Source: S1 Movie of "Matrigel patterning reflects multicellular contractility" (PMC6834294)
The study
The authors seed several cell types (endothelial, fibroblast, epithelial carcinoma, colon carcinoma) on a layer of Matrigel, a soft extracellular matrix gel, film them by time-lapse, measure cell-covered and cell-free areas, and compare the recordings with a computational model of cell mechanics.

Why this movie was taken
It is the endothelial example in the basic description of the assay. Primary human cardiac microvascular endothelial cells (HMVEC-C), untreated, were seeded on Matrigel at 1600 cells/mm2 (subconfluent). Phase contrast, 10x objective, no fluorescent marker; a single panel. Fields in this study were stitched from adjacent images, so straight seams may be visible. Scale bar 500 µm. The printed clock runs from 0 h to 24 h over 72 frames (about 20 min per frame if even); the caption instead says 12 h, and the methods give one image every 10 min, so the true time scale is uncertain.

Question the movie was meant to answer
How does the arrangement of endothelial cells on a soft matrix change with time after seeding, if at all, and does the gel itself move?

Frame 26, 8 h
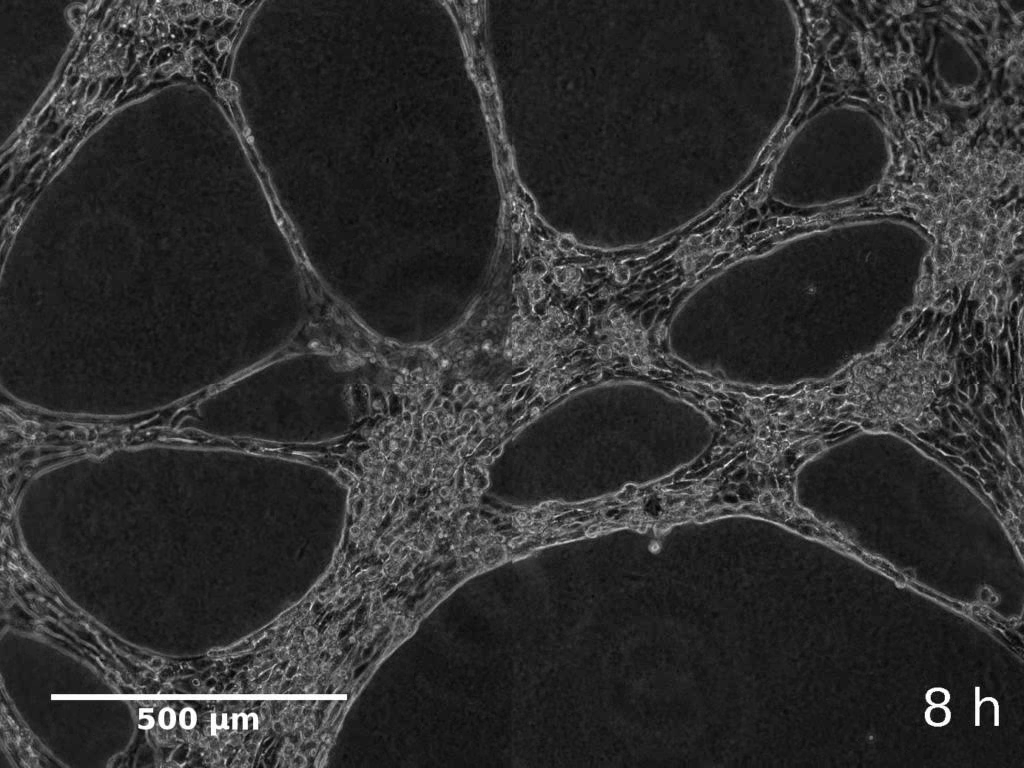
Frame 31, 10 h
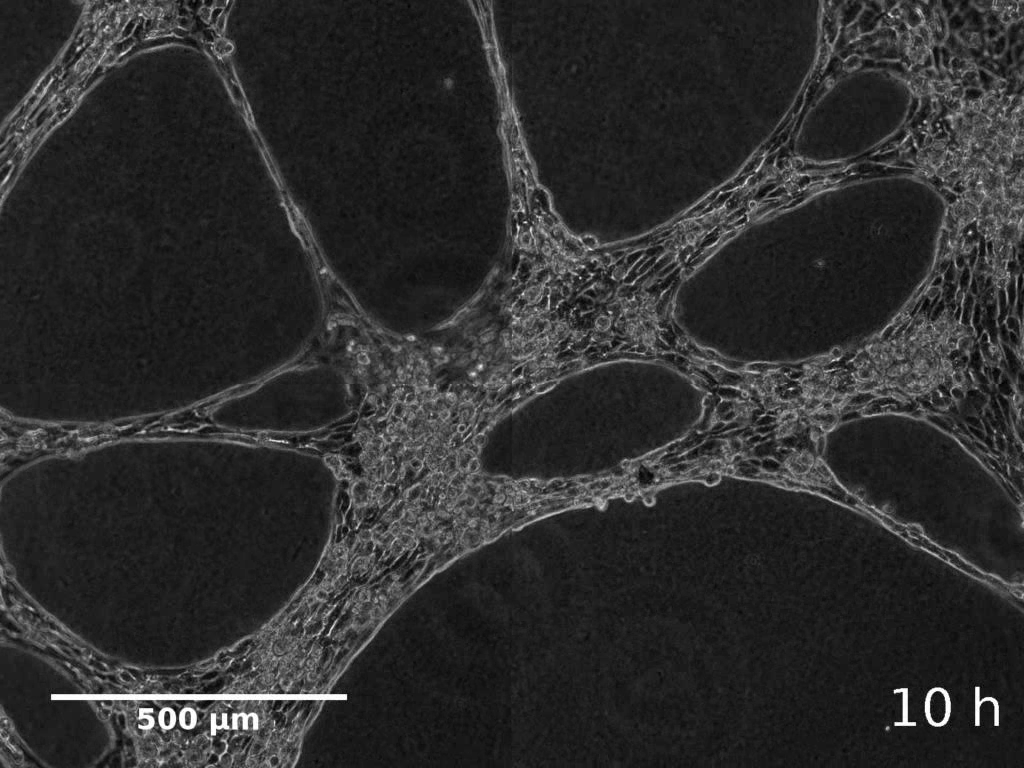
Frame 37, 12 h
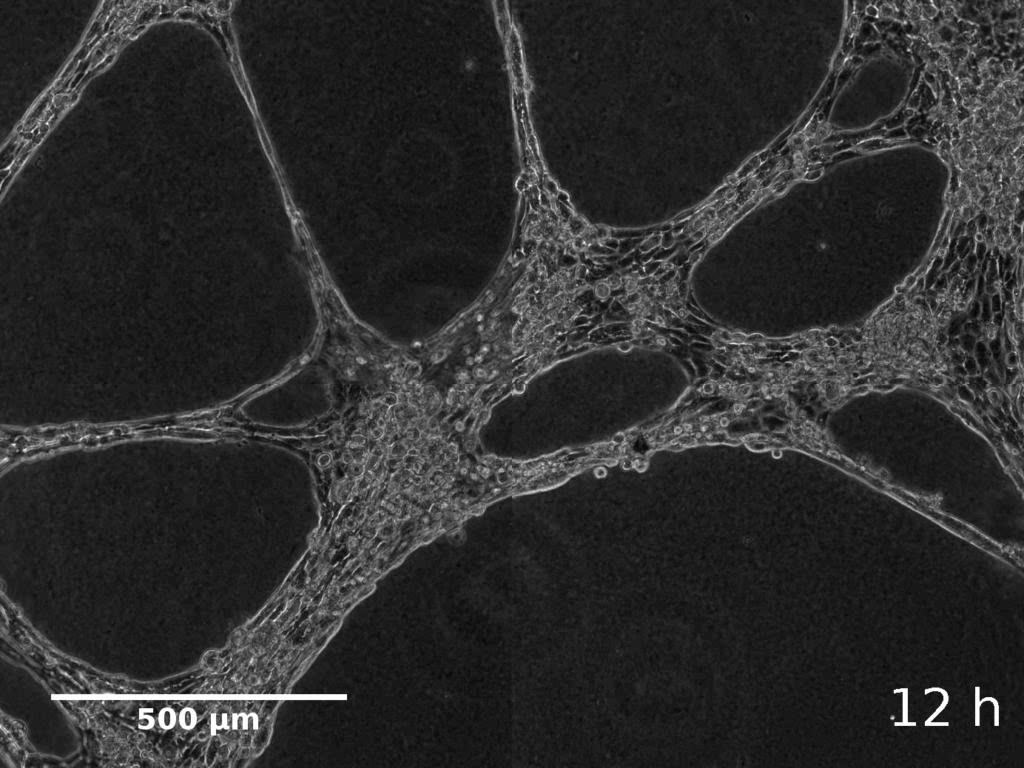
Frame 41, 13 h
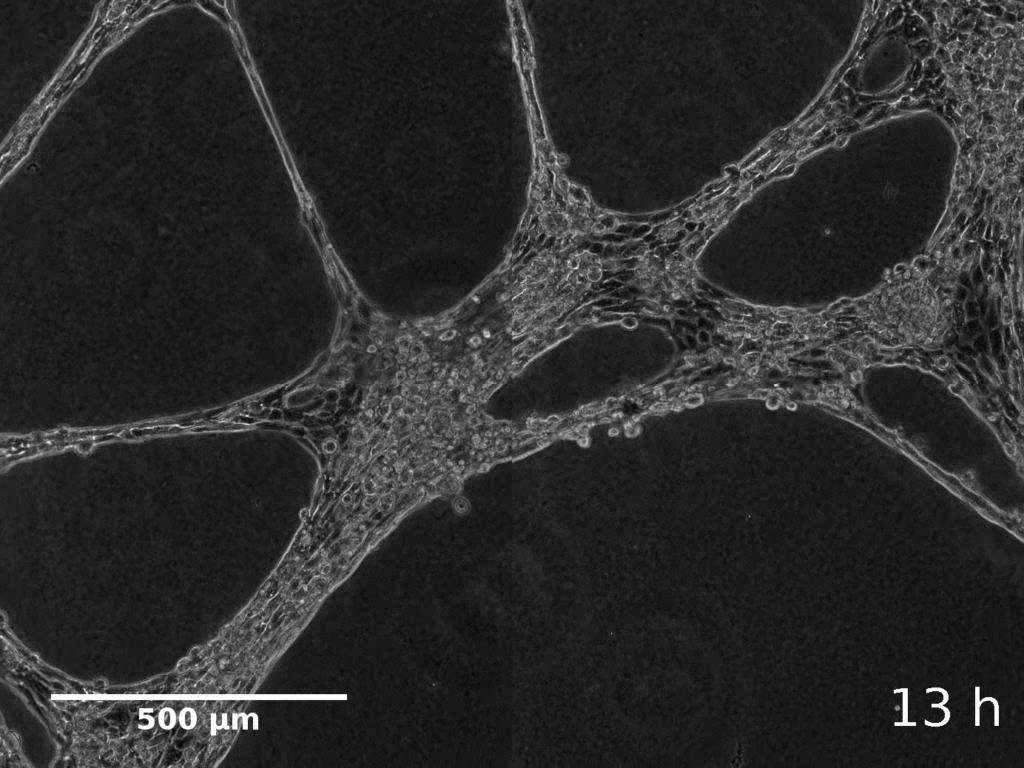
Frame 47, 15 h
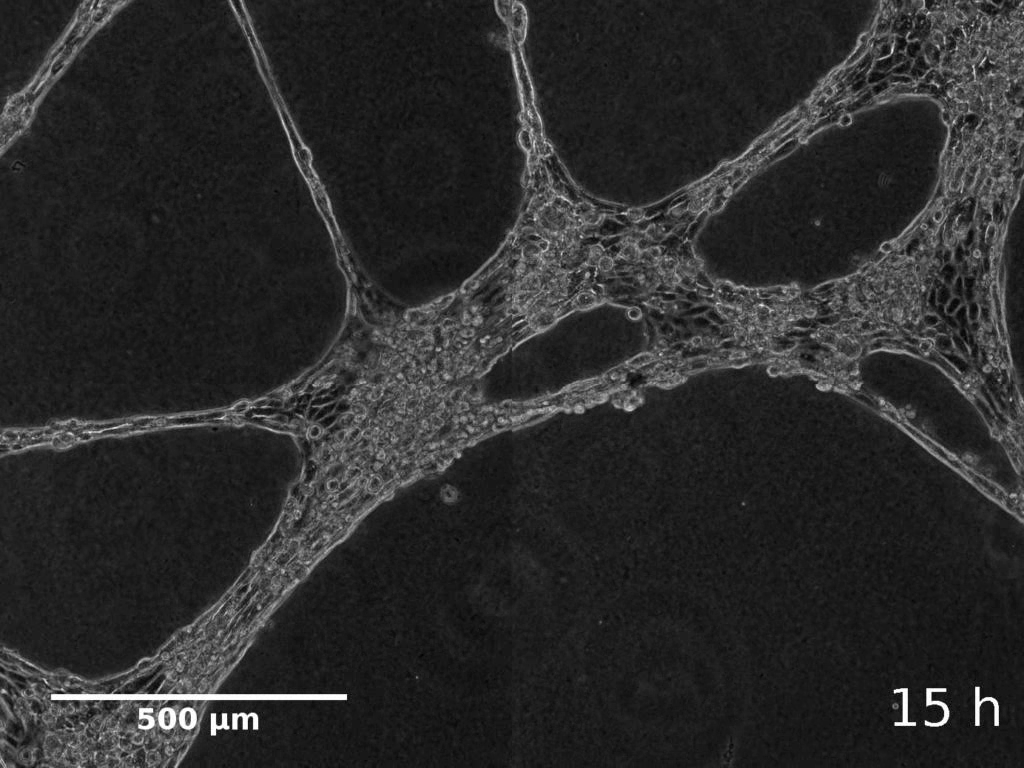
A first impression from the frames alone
Two landmarks in one gap move together, then separate: the striated mark keeps rising while the speck stops and may turn back toward the oncoming lower rim. Seen: the gap holds a second landmark, a faint striated mark that the notes do not use. Up to about 12 h (frame 37) the mark and speck rise together at nearly constant spacing. They then separate, from very roughly 120 to 160 µm by frame 55 (read by eye from the close-ups). The mark goes on rising, while the speck stalls near frame 47 and seems to slip about 10 µm back toward the lower rim in frames 51-55. Inference: the notes take the speck to have come loose. It may instead be held in gel that the lower rim pulls toward itself while the cells climb forward over it, so that gel would be stretched between two opposing rims. That would be rearward traction under an advancing collective edge, the opposite of simple pushing.

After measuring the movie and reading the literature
One speck slips back as gel moves forward
In one shrinking cell-free gap, one small bright speck stalled and slipped back about 10 to 15 µm toward the approaching cell edge while the fine gel texture beside and above it kept moving the other way, so the speck had separated from that gel and does not show the gel being stretched.

Endothelial cells on thick Matrigel gather into cords, and the gaps between them move and close as the cords shift. In the right-centre gap the first reader saw a bright speck and a striated mark rise together and then part. That is real, for one speck in one gap. Their spacing goes from about 112 µm to about 155 µm; the speck stalls near frame 47, drops 10-15 µm toward the lower rim and is swallowed at frames 55-56, while the mark keeps rising.

Did the gel itself turn back? At the depth of the visible texture, no. I removed the camera-fixed pattern and followed the faint texture of the bare gel. It moves non-uniformly across the field, so it is not only a camera pattern. With the speck masked out, texture around it rises at about 2.1 px per frame while the speck falls at 0.7; left, right and above agree, and below agrees with a weaker peak. The reader named this outcome as refuting the stretched-gel reading. Neither of the two other landmarks, the mark and a faint dot, turns back when it later comes about as near to the same rim, though they may lie deeper.

So the speck parted from the gel that carries the texture. Why is untested. From frame 47 its slip grows from 2.1 to 4.0 px per frame as the rim comes from about 76 to 27 µm away, which suggests pulling. Before frame 44 slip is small, of either sign and unordered, and control landmarks wander by 0.8 to 1.25 px per frame.

Other movies help little. None of five shows a reversal. In the A431 movie a speck and three of four small dots run to a rim and crowd there; the fourth stalls. The texture beside them shows no displacement, but I did not exclude fixed optics there. In the colon carcinoma movie several specks appear to stay mid-gap, by eye. A thin surface film sliding over deeper gel, debris reeled in by cells, and debris moved by flow all remain open; no depth data exist.

The source paper already reports features carried to hole rims, with trajectories in Fig 1C that appear to include this A431 speck, and calls it co-movement of cells and matrix. Bead work on Matrigel shows endothelial cells recruiting matrix beneath them. What is left as new is small: one bright feature in this endothelial movie is not a faithful marker of the gel around it. Beads at two depths would decide the cause.

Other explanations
1) Bulk gel reversing between two rims (the reader's reading). For: speck reverses while the mark rises. Against: texture rises at about 2.1 px/frame around the speck; 0 of 2 other landmarks reverse. 0.05.
2) Thin surface film pulled rearward over deeper gel. For: clear slip from about 76 µm; in S3, 3 of 4 small dots move with the speck to the rim and crowd there. Against: no surface marker in S1; the fourth S3 dot stalls at x 587-592 with weak signal; the dot between speck and upper rim lags only slightly and near noise. 0.3.
3) Loose debris reeled in by protrusions or fibrils. For: slip fastest when close, speck swallowed. Against: clear slip at about 76 µm, and no protrusion resolved at 10x. 0.35.
4) Loose debris moved by flow or slope, not pulled. For: early slip is unordered and of either sign. Against: late slip rises as the rim nears, in one event only. 0.25.
5) Stage drift, seam or tracking error. The relative motion survives: shared x wobble in mark and dot (f41, f63) cancels in differences, and the motion is visible by eye. Under 0.05.

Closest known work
Nearest, opened: PMC6834294 (source): features carried to hole rims in A431, and a creep model. New here: one speck in the endothelial movie measured against surrounding texture, moving opposite to it.
PMC6327038 (passages opened): beads in Matrigel show endothelial cells recruiting matrix beneath them, with permanent deformation. Same: matrix pulled toward cells. Differs: passages read do not treat an advancing rim or opposite motion of markers.
PMC4799373 (passages opened): fibroblasts closing a gap in a collagen microtissue tow fibronectin into the gap. Same: closing gap. Differs: opposite direction of transport.
PMC4133044 (not opened; title and abstract opening only): cell-matrix mechanical feedback model of endothelial networks.

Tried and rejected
Early upward slip of the speck (f26-36, -0.8 to -1.6 px/frame): the mark shows -0.6 to -0.8 at similar times and some texture peaks are weak, so not claimed. Automatic search for more S1 specks gave only faint or short tracks and no second reversal was identified; their slip was not measured. S3 'dark pair' correlation (14,-9) hit the search edge and is not used. S3 rim value at f50 (530) is false. S2 specks move in a drifting field without texture reference. S8 was displayed saturated and not analysed further. Automatic speck positions after f54 are rim structure and were discarded.

